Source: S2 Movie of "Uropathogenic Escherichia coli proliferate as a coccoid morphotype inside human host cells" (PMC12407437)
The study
The authors infect a confluent layer of cultured immortalised human bladder epithelial cells (PD07i) with the cystitis strain UTI89. They use live fluorescence microscopy to follow single bacteria inside the host cells, looking at their growth, division, size and shape.

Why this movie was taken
It is part of the basic description of how intracellular bacteria behave over a long period. The UTI89 bacteria carry a plasmid (pGI6) that makes mCherry throughout their cytoplasm, shown here in gray, so the bright shapes are the bacterial cell bodies. No host membrane or nuclear stain is described for this movie. Imaging generally began about 6 h after infection, at 37 °C and 5% CO2, with gentamicin in the medium to kill bacteria outside host cells. Single panel, HILO illumination, 100x objective. The printed clock runs from 0 to 490 min over 50 frames, so about 10 min per frame. Bacteria can move in and out of focus. Scale bar 1 µm.

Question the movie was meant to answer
What happens to the number, size and shape of the bacteria inside a bladder cell over several hours?

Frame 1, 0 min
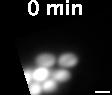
Uropathogenic *E. coli* turns bladder cells into a shelter. In other work, UTI89 binds the host surface with FimH-tipped type 1 pili, is taken up, and may stay in a membrane compartment or escape into the cytosol and multiply into a packed intracellular community. There it is protected from urine flow, many immune cells and poorly penetrating antibiotics such as the gentamicin used here. A growing rod normally lengthens by adding side-wall peptidoglycan, then FtsZ directs a septum at mid-cell. The balance between elongation and division sets its length, so the movie tests whether that balance holds over hours inside the host.

At the start, probably about 6 h after infection, the bacteria already sit as a small cluster: about six mCherry-filled bodies are distinguishable, with more signal running into the crop edge, so this is not a full count. Most are short ovals about 1–1.3 µm long, stubbier than the 2–4 µm rods typical of growing *E. coli*, which suggests a coccoid state, although rods standing on end would also look round. The cells differ in brightness, through mCherry content, depth or overlap. Their closeness fits descent from a few founders, but no division has yet been seen, and the unstained host membranes cannot show whether a vacuole encloses them.

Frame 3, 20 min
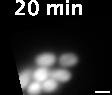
The bacteria hold their places and none visibly divides in these 20 minutes. The same six bodies can be followed throughout, and the seventh, beside the brightest cell, was already partly in view at the crop edge, so it is not a newborn. *E. coli* can double in about 20 minutes in rich medium, but early intracellular UTI89 is reported to take 30 minutes or more, so this pause does not yet mean arrest.

The clearest change is in the oval beside the brightest cell, away from the crop edge, which now spans roughly 1.3–1.4 µm instead of about 1.1 µm. It may be elongating by adding side wall before septation, but a short rod tipping into the focal plane would look the same. Some neighbours brighten while others dim, which fits small changes in depth better than a shared change in mCherry production. The stable arrangement suggests that the host cell or tight packing confines them and limits swimming.

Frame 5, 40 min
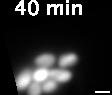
The bacteria still complete no visible division: the same seven bodies persist after 40 minutes. That is already longer than a fast *E. coli* cycle in rich medium, though still compatible with slow intracellular growth.

The oval beside the brightest cell remains the best candidate for elongation, reaching about 1.5 µm by 30 minutes and staying near that length. Its outer end is now brighter than the end touching the brightest cell. Freely diffusing mCherry should fill one cytoplasm evenly, so this probably means a tilted rod or two overlapping cells; septation is possible, but no clear constriction separates two daughters.

The bacterium at the cluster's outer corner narrows, sharpens and turns slightly, while the lowest one dims. These opposite changes fit individual cells tilting or shifting in depth, perhaps nudged by host movement or growing neighbours, rather than altered mCherry synthesis. Its slimmer outline also suggests that blur exaggerated some of the earlier roundness. More of the crop-edge bacterium is exposed, so its apparent enlargement is not evidence of growth.

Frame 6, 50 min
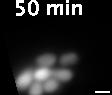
The bacteria still complete no division: the same seven bodies keep their arrangement through 50 minutes. The group as a whole has probably shifted in depth within the host cell, or the focus has drifted. Most cells dim and soften together, the outer-corner bacterium most of all, while the lowest one keeps its signal. mCherry is a stable protein, so losing this much in 10 minutes without growth to dilute it is unlikely, and bleaching should have dimmed all the cells by a similar fraction.

The elongation candidate now looks weaker. The oval beside the brightest cell has a main body of only about 1.2 µm, joined to its neighbour by a faint bridge. A growing rod would not shorten like this, so the earlier 1.5 µm length probably included tilt or an overlapping out-of-focus cell. The faint stretch could also be a developing septum, but blur prevents that conclusion. Slow growth and a pause in growth both remain possible.

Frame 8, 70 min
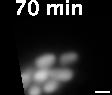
The bacteria still show no completed division at 70 minutes, with the same seven bodies in place. If each were cycling in under about an hour, all should have divided by now, so growth in this group is probably slow or paused, unless daughters were hidden above or below the focal plane.

The bacterium above the brightest cell regains much of its mCherry signal by 60 minutes, then dims slightly. That quick recovery supports the depth-shift explanation for the dimming at 50 minutes, because new mCherry would need time to be made and mature. This cell and the outer-corner one now look slimmer and more rod-like, which fits tilt or focus better than remodelling of the wall.

The bridge beside the brightest cell has filled in, restoring a body of about 1.5 µm. This argues against a deepening septum and makes a tilted rod or a hidden overlapping cell more likely. The crop edge has cut into the outermost bacterium, so its apparent shrinkage is not biological.

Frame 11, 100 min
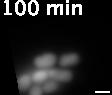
The bacteria still complete no clear division by 100 minutes. The same seven main bodies keep their neighbours and stay roughly 1–1.5 µm long, so they have neither multiplied visibly nor grown into filaments; the outer-corner bacterium is still about 1.3 µm. If they were growing without dividing, they should be lengthening by now, so the cell cycle in this group is probably slow or paused as a whole, rather than blocked only at septation.

The stretch beside the brightest cell looks like a weak link at 80 minutes, an almost even bar at 90, and by 100 a body slightly brighter than the outer end. A septum would not open and close like this, so a short cell lying partly beneath or above its neighbour is now more likely, though one tilted rod remains possible.

The bacterium above the brightest cell brightens until 90 minutes, then dims and blurs along with the lower cells, while the brightest and outer-corner cells hold almost steady in the last 10 minutes. Such unequal changes again fit shifting depth better than altered mCherry production.

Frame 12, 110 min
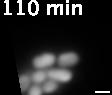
The bacteria still complete no division by 110 minutes, and the same seven bodies keep their places. Most of the group comes back into sharper focus. Five cells brighten while the formerly brightest one dims and the crop-edge cell gains nothing, which fits a change in depth or tilt better than ten minutes of new mCherry synthesis.

The sharper view shows the cell beside the formerly brightest one as a continuous, tapered rod about 1.6–1.7 µm long, with a distinct boundary from its neighbour and no constriction. The 100-minute preference for a hidden second cell now looks weaker: one rod that had been tilted explains this better, with its cytoplasm now lying flatter in focus. Its length could include slow elongation, but a change in tilt alone could account for it.

The bacterium above has a shallow shoulder on one flank, already hinted at 100 minutes. It could be an early division site, but without a matching indentation opposite, two overlapping cells remain possible.

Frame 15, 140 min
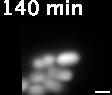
The bacterium in the upper row beside the outer-corner cell now shows the first convincing sign of division. Its shallow shoulder persists through 130 minutes, then by 140 opposing indentations mark it into two lobes of about 0.8 µm, joined by a slightly dimmer waist. Probably an FtsZ-guided septum is closing at mid-cell, but cytoplasmic mCherry cannot show whether the daughters are sealed, and two overlapping cells becoming resolved remain possible. The pair spans about 1.5–1.6 µm, little more than the parent did, so the bacterium is probably splitting at a short length and making coccoid daughters.

The outer-corner bacterium lengthens from about 1.4 to 1.5 µm while staying sharp and smooth, and it becomes the brightest cell. Elongation is the simplest reading, although part of the change could be tilt. Growth is then slow rather than fully paused.

The tapered rod below stays one continuous body until 130 minutes and by 140 has a dim inner part and a distinct oval outer end. It may be starting to divide too, but blur in the lower cells leaves two cells at different depths equally possible.

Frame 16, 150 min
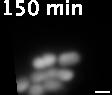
The dividing bacterium in the upper row has not visibly separated. Its two lobes remain and the flank notch persists, but mCherry fills more of the waist than at 140 minutes. A closing septum should deepen, not refill, so blur is probably hiding a narrow septum; two overlapping cells shifting in depth would also fit. The body spans about 1.6 µm, so any elongation over 10 minutes is within the uncertainty.

The outer-corner bacterium loses roughly 40% of its brightness yet keeps its length and outline. Lysis would probably empty the cytoplasm more completely, and this cell has dimmed and recovered before, so a depth shift is likelier.

Below it, the dim inner body and brighter oval end are joined by a fainter stretch, with centres nearly 1 µm apart. This is what the early waist of a second dividing rod would look like, but two cells at different depths remain possible. More of the crop-edge bacterium is exposed, which is not growth.

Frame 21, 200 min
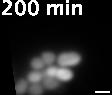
The bacterium in the upper row is very probably dividing, the first convincing division of the movie. Its waist persists at 160 minutes, then deepens steadily from 170, and by 200 two round lobes of about 0.9 µm are obvious, their centres now about 0.75 µm apart instead of 0.6. The midline is still only about 15% dimmer than the lobes, so the daughters touch, and they may not be sealed yet. Constriction has already lasted over an hour since the two lobes appeared, far slower than septation in fast-growing *E. coli*. The daughters will be coccoid because their parent constricted at only about 1.5–1.6 µm.

The rod below keeps its own waist from 160 to 200 minutes, with a small inner lobe and a larger outer one. It is probably a second division running almost alongside the first. The two lobes brighten and dim independently, which would also fit two cells at different depths.

The outer-corner bacterium has lengthened smoothly, from about 1.5 to 1.6 µm, without a constriction. Added to its earlier gain, this is about a fifth to a quarter longer than at 100 minutes, so it is probably growing slowly. Neighbours therefore appear to be at different stages of one slow cycle.

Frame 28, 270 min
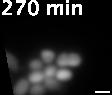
The upper-row daughters have now come fully apart. Their centres move from about 0.75 to nearly 1.1 µm apart and a dark gap opens between them, mostly after 240 minutes, which supports a completed division. They remain about 0.9 µm across, with no obvious regrowth. From first two lobes to open gap took roughly two hours.

The middle-row pair below follows closely: its waist has deepened steadily since 210 minutes, and by 270 the midline is about a quarter dimmer than the lobes. Such progressive deepening is better explained by a division than by two unrelated cells shifting in depth, so this is probably the second division in the group.

The outer-corner bacterium is now very probably starting to divide as well. It was a smooth oval until about 210–230 minutes, gains a shallow waist by 240–250, and by 270 has two similar lobes with a faintly dimmer midline, which fits an FtsZ-guided septum beginning to close. The whole cell has stayed at about 1.6 µm since 180 minutes, so elongation seems to have stopped before it constricted, and it too is dividing short.

Another bacterium appears at the crop edge, but the retreating edge exposes it, so it is not counted as growth.

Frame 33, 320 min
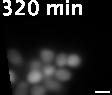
The middle-row bacterium has very probably finished dividing. By 280–300 minutes its inner and outer daughters stand about 1 µm apart with a dark gap, after roughly two hours of steady deepening, much as in the upper row. The inner daughter is the smaller; the outer one then dims and softens, probably as it shifts in depth.

The outer-corner bacterium is well into the third division in this group. Its shallow waist persists to 300 minutes, then deepens into a clear cleft by 310–320 as the two centres move from roughly 0.6 to 0.75 µm apart. The midline is still only 10–15% dimmer than the weaker half, so the halves remain in contact. They begin to differ in brightness by 320. Two connected cytoplasms should share mCherry freely, so this may mean a sealed septum, though one half tilting out of focus would look the same.

Both halves are near-spherical, about 0.8–0.9 µm across. The upper-row daughters remain about that size, so division is yielding small coccoid cells with little visible regrowth. The group now numbers about nine from seven, or ten once the outer-corner halves are counted as separate. The newly exposed crop-edge bacteria are not births.

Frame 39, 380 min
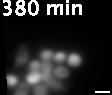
The outer-corner daughters have now come fully apart, which supports a completed third division. Their centres move from about 0.75 to nearly 1 µm apart and a dark gap opens, mostly between 350 and 370 minutes, as the inner daughter shifts toward its upper-row neighbour. That daughter fades until 360 minutes and then recovers, so its earlier dimness probably came from depth rather than less mCherry. About 100 minutes passed between the first two lobes and the open gap, a pace similar to the two earlier divisions.

No further division is clear, so the tracked group stands at about ten. The daughters remain near-spherical, roughly 0.8–0.9 µm across. Growth is therefore slow or paused, perhaps limited by nutrients or confinement, though neither is measured here; in genetic screens, UTI89 inside cultured bladder cells behaves as if short of several nutrients (PMC11495030).

Bacteria still shift locally within the host. A faint rod on the inner side of the cluster swings through a large angle, probably pushed by host movement or neighbours, while the compact central body becomes a dim, elongated smear that could be tilt or overlap. The bright, round bacterium beside the crop edge was already partly visible, so it is not newborn.

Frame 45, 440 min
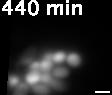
The bacteria complete no clear new division from 380 to 440 minutes, so the tracked group stays at about ten. The outer-corner daughters remain roughly 0.8–0.9 µm across with centres about 0.9 µm apart, more than an hour after their gap opened. The inner one now looks slightly oval, but that difference is too small to call elongation. A long delay before regrowth is therefore likely, although the movie cannot separate slow growth from a pause.

The central smear resolves into a compact bright body with a dimmer one below it, about 0.9–1 µm apart. They separate within 10 minutes of 380, partly merge at 420 and resolve again. The divisions seen here took about two hours, so such a sudden, reversible split fits cells tilting or changing depth better; a hidden division remains possible, and the dim body, which also runs into the bacterium beneath it, might be an eleventh cell. The adjoining upper-row daughter dims and becomes partly masked by its neighbours.

The faint rod leans further and drifts inward, touching the cluster by 440. It is probably being carried by host movement or pushed by neighbours, since swimming would be far faster.

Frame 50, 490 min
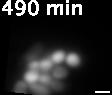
The bacteria complete no clear new division in the last 50 minutes, so the tracked group ends at about ten, or eleven if the dim body below the central one is a separate cell. One upper-row daughter can no longer be separated from its neighbours after 460 minutes. The outer-corner daughters are still only about 0.8–0.9 µm across, roughly two hours after their gap opened. The inner one looks more oval and tilted, but overlap with that hidden neighbour could explain this, so regrowth remains unproven.

The bright bacterium near the crop edge dims sharply after 440 minutes and is gone by about 480, probably by leaving the focal plane, though lysis cannot be excluded. The faint rod turns more upright by 460 minutes and then stays against the cluster.

Over eight hours, a rise from about seven to ten is only about half a doubling, far slower than reported early intracellular growth. All three divisions seen occurred in short cells and left coccoid daughters, with no filaments. In mice, UPEC communities generally change from rods to cocci at about 6 hours (PMC3485042), so a maturing community could explain this, as could nutrient limitation or confinement, but none was tested here.

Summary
Uropathogenic *E. coli* can shelter inside bladder cells, where gentamicin and many immune cells reach it poorly. In a growing rod, new side wall lengthens the cell and FtsZ directs a mid-cell septum, so cell size reflects the balance between growth and division. Here about seven trackable bacteria, mostly 1–1.5 µm long, sat packed together and showed no two-lobed cell for over two hours. The upper-row bacterium then constricted, with two lobes by 140 min, and its daughters stood apart by about 260. The middle-row rod very probably followed, with a waist from about 150 min and an open gap by 280. Their outer-corner neighbour lengthened from about 1.3 to 1.6 µm between 100 and 180 min, stopped elongating, gained a waist by 240–250, and was split by 360–370. The divisions left coccoid daughters, the clearest about 0.8–0.9 µm across, with no convincing regrowth by 490 min. The cells stayed clustered while tilting and shifting depth, probably moved by the host or by neighbours. Growth was therefore slow. UTI89 inside cultured bladder cells is thought to be short of several nutrients (PMC11495030), but neither nutrients nor confinement was measured here.

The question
The movie answers this partly. Number rises modestly, from about seven to ten tracked cells, about half a doubling in eight hours; overlap, depth shifts and the moving crop edge make the count approximate, and an eleventh cell is possible. Size falls: a bacterium that began at about 1.3 µm grew only to 1.6 µm before splitting, so each daughter, at 0.8–0.9 µm, is smaller than the parent was at the start. Shape shifts from short ovals toward cocci, without filaments. The 0, 140 and 320 min frames show this best, with 270 and 380 min confirming separation. Cells seen end-on also look round, so shape is less certain than division.

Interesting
1. The bacteria took about 100–130 min from first two lobes to an open gap. Slow septal wall synthesis, or delayed splitting of sealed daughters, could explain this. A companion movie of the same study favours slow septation: in intracellular cells, labelled FtsN is already at the division site at the start and stays for about 70–80 min while the mCherry waist deepens. I am moderately sure, since blur obscures the onset here. A fluorescent D-amino acid and photobleaching of one half would separate the stages.

2. The daughters did not visibly regrow for about two to four hours, so division may be reductive, as in starved bacteria, producing a small, possibly stress-tolerant state. A little gentamicin reaching them could also slow growth. I am fairly sure of the small size, but not of a true pause. Three-dimensional volume tracking, a ribosomal growth reporter, and changing the nutrients or the antibiotic would test it.

3. Two neighbours divided almost together and a third about 100 min later, and a faint rod turned slowly after 320 min. Growth of intracellular communities is also uneven in a bladder-chip model (PMC8354636). Differences in age, compartment or contact with the host cytoskeleton could explain both; this is speculative, with only three divisions. Vacuole and actin markers, cytoskeletal inhibitors and non-motile mutants would help.

